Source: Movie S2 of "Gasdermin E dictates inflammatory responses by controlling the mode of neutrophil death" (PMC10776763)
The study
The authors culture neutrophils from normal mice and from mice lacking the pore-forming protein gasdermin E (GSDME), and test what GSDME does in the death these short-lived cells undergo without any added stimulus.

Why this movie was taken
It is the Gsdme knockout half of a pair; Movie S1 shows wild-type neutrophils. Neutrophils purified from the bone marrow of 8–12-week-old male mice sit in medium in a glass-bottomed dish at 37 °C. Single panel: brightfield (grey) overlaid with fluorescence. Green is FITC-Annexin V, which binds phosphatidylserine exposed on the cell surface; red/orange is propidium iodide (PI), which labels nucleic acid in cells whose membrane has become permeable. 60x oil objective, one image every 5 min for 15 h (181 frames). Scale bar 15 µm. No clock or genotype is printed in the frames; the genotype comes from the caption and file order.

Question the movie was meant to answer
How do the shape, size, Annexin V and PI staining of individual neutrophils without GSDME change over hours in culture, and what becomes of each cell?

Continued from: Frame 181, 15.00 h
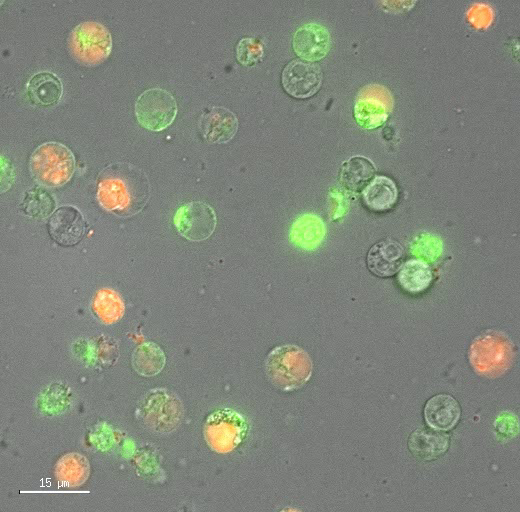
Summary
Neutrophils removed from marrow die asynchronously by a built-in programme. At 0 h most are round, about 8 µm wide and unlabelled. By 0.75 h many ruffle or crawl, and over later hours many bleb, some repeatedly rounding up again, presumably through actomyosin contraction. Phosphatidylserine exposure begins in followed cells around 1.1–1.2 h and spreads until most carry at least faint Annexin V by 15 h, usually while excluding PI at near-constant size.

Sealed apoptosis is not the only outcome. About ten followed cells admit PI, between 2.08 and 10.92 h. Four balloon first: two after phosphatidylserine exposure (PI by 3.75 and 4.08 h) and two without a prior Annexin V rim (PI by 6.08 and 10.92 h). Five lyse without ballooning, at constant size or with shrinkage (5.58, 7.08, 10.50, 10.83 and 10.92 h), and one small cell at 2.08 h may have been necrotic. Late in culture, four Annexin V-positive cells collapse within five minutes into ragged remnants without clear nuclear PI (10.00, 11.92, 12.83 and 14.17 h), and one unlabelled cell breaks apart outright (13.75 h), leaving a small body with faint PI.

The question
The movie answers this partly. Without GSDME, individual neutrophils commonly round up, expose phosphatidylserine and keep roughly their size while excluding PI, then in some cases shrink abruptly (10.75 and 15.00 h frames). A minority swell to about 9–11.5 µm or admit PI (4.42, 6.33 and 7.58 h frames), so GSDME is not required for either. Annexin V usually comes first, but not always.

The fate of each cell is less certain. Cells drift, touch and leave focus, some were dead at 0 h, and a cell that has lost its DNA may look PI-negative: the brightest lysed cell loses its PI signal by 6.8 h and never regains it. The wild-type Movie S1 does not settle GSDME's contribution by eye. By a rough count of cells in view, the PI-positive share rises alike in both, from about one in eight at 0 h to about four in ten at 15 h, and wild-type cells also end as sealed spheres, pale swollen cells and shrunken PI-positive remnants. One field per genotype, with dead cells drifting in, is too little to show a difference in the mode of death.

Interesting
1. Blebbing often reverses before phosphatidylserine exposure (2.75, 5.17 and 13.83 h). Cells may contract without yet committing to death. I am moderately sure, because tracking is imperfect. A caspase-3 reporter with caspase or ROCK inhibitors would test it.

2. The distended cell with an Annexin V cap is the one already distended at 0 h, and it lacks PI throughout the 15 h. It could be a sealed balloon, but no nucleus shows in any orientation, and dead cells with the same layout nearby lose their compact PI balls, so it is more likely a leaky ghost without DNA. Preloaded calcein, a nuclear dye and small dextrans would distinguish these.

3. In some lysed cells PI spreads from compact balls through a dome, while Annexin V-rich material stays on the other side (4.42 to 7.58 h), and ghosts persist for hours. Chromatin may loosen inside a membrane that is permeable but not torn apart. I am fairly sure of the spreading, not the cause. Histone imaging with PAD4 or elastase inhibition, and LDH release with NINJ1 loss, would test this. In other cells NINJ1 promotes membrane permeabilisation in secondary necrosis (PMC10657445), and some caspase-driven secondary necrosis needs no GSDME (PMC12697764).

